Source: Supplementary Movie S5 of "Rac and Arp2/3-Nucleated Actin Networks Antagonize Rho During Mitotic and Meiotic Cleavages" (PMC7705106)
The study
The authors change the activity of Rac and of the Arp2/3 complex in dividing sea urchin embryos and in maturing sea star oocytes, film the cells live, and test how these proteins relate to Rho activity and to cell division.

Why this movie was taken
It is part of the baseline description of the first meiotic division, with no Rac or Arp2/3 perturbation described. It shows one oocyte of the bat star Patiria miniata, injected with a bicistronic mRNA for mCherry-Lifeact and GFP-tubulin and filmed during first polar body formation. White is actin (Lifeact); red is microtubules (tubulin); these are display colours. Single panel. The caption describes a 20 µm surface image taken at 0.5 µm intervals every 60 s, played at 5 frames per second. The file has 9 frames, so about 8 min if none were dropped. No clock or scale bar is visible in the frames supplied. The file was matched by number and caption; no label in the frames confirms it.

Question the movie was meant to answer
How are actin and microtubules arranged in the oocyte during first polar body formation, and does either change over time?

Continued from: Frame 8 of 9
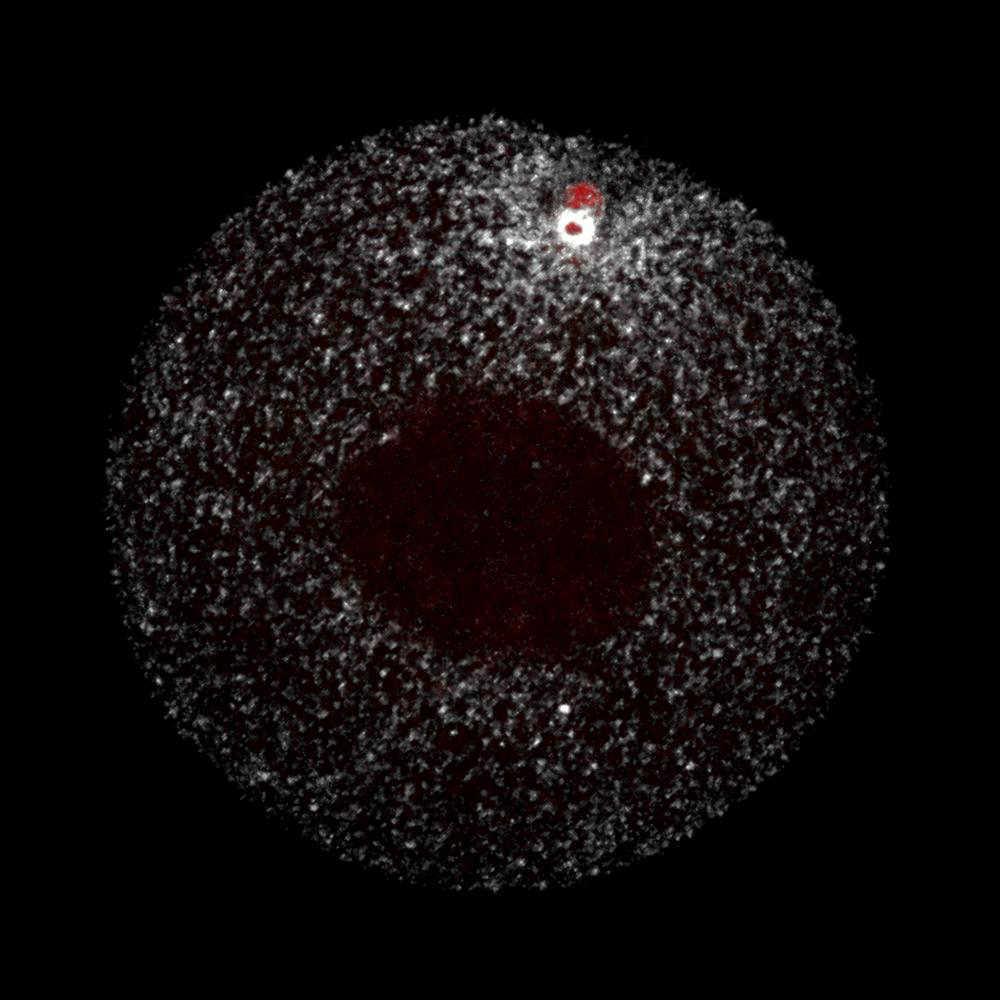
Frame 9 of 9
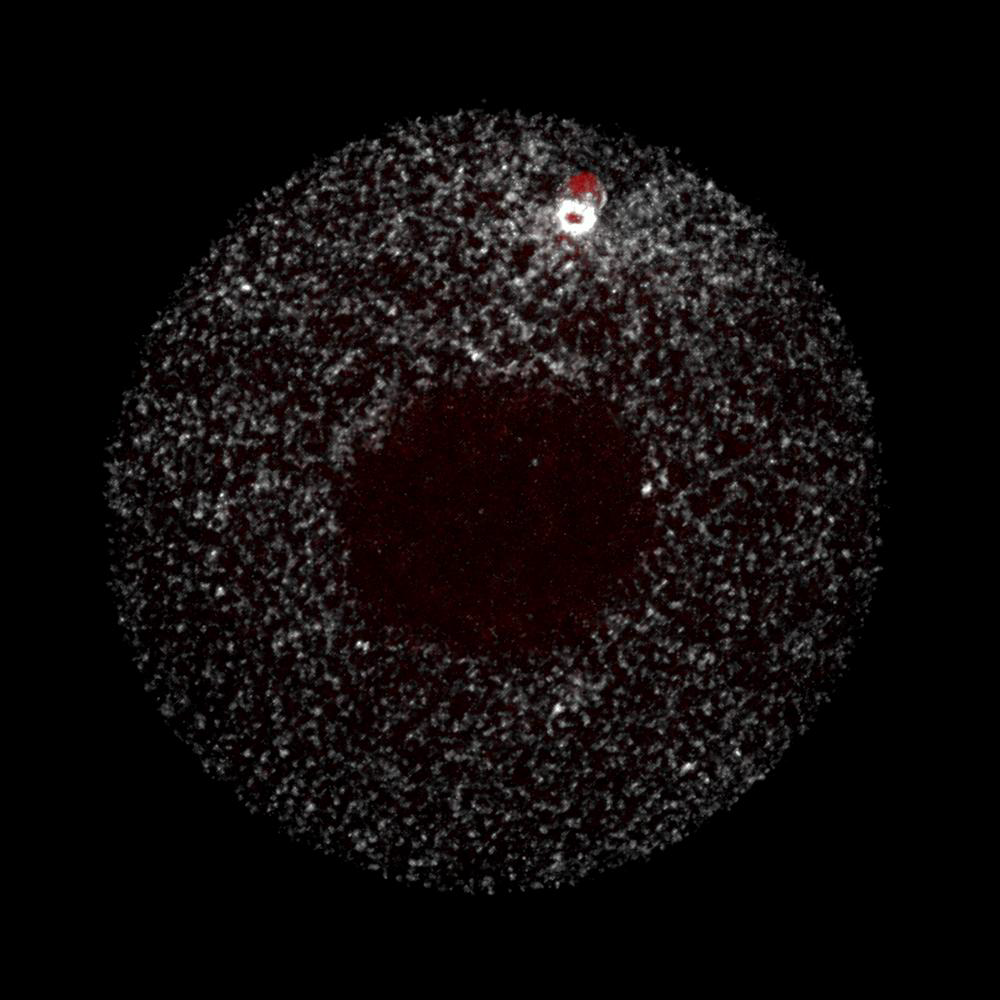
The oocyte is holding its contractile ring almost fully constricted around a small tubulin core, probably compacted midzone microtubules. The opening narrows little, though the ring looks slightly flatter. That fits resistance from the microtubule bundle, but tilt or limited resolution could hide further closure.

The tubulin cap beyond the ring is slightly smaller but no brighter, and a thin Lifeact arc now clearly borders one side of it and joins the ring. This is probably the polar body's own cortex, far poorer in actin than the ring, which strengthens the case that the cap is the extruded spindle half. Weak tubulin streaks on the oocyte side may be remnants of the other half.

Ring and cap have moved outward together with the animal margin, keeping the same distance from it, and the outline is now slightly longer along the animal–vegetal axis. The animal side is therefore probably re-extending after the contraction wave and carrying the polar body with it. Nearby cortical actin has thinned further, though the ring stays intense. Abscission is still not evident, so the movie ends with the polar body formed but apparently still connected.

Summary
The sea star oocyte sends a wave of cortical F-actin from its vegetal to its animal pole, then divides very unequally with a small actin ring around the cortical spindle. Times assume 60 s per frame. At 0 min a two-lobed microtubule mass marks the animal pole, with a dense one-sided F-actin patch beside it and sparse cortical clusters. At 1 min a fine F-actin mesh appears on the vegetal side while clusters fade near the animal pole. By 2 min the mesh covers most of the imaged cortex, sparing a zone around the spindle, and the patch has dispersed. Half-maximal rise comes about 1.5 min later at the animal pole than at the vegetal pole, and half-maximal fall about 2.5 min later. At 5–6 min the outline is clearly wider across the animal–vegetal axis, consistent with a contraction wave. The actin-poor zone narrows continuously from 3 min, and its rim becomes a collar at 5 min and a continuous ring at 6 min, around probable midzone microtubules, with a tubulin cap beyond it, probably in the polar body. By 8 min cortical actin has thinned and the animal side has re-extended, but the ring persists around a small tubulin core. Abscission is not seen.

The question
Both networks are polarised and both change. Microtubules begin as a two-lobed mass (frames 1–3), show one compact lobe (frame 5), then a core inside the actin ring and a cap beyond it (frames 7–9). F-actin goes from clusters with a patch (frame 1), to a vegetal mesh (frame 2), to a nearly cortex-wide mesh with a spindle-associated gap (frame 3), to animal enrichment as the vegetal side empties (frame 5), to an intense ring (frames 7–9). The movie answers the descriptive question clearly for the actin wave and the ring, but only partly for the spindle, because tilt, focus and bright actin lying over it can hide microtubules. With one oocyte and no perturbation, it cannot assign roles to Rho, Rac or Arp2/3.

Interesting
First, the F-actin rise travels vegetal to animal and falls in the same order. This matches the known vegetal-then-animal actin accumulation (PMC3832532) and the direction of the Rho-driven contraction wave (PMC5636809). I am confident of the order, less so of the speed at one frame per minute. The wave could stiffen the cortex behind the pole or supply actin to the ring. Faster imaging with active Rho, plus Arp2/3 or formin inhibition, would test it.

Second, the spindle's outer end sits in an actin-poor zone that shrinks to become the opening of the ring. It may locally soften the cortex for budding, as tension measurements in starfish suggest (PMC3832532), or be simply the last place the wave reaches. Moving the spindle, depolymerising microtubules and imaging active Rho and Rac would show whether the spindle sets it.

Third, ring closure slows between 6 and 8 min around persistent tubulin, while the ring outlasts the wave. Compacted microtubules may resist closure, and the ring may have separate actin maintenance. I have low confidence in resistance, because the opening is very small. Higher-resolution imaging, acute microtubule disruption after ring assembly and actin photobleaching would test both ideas.

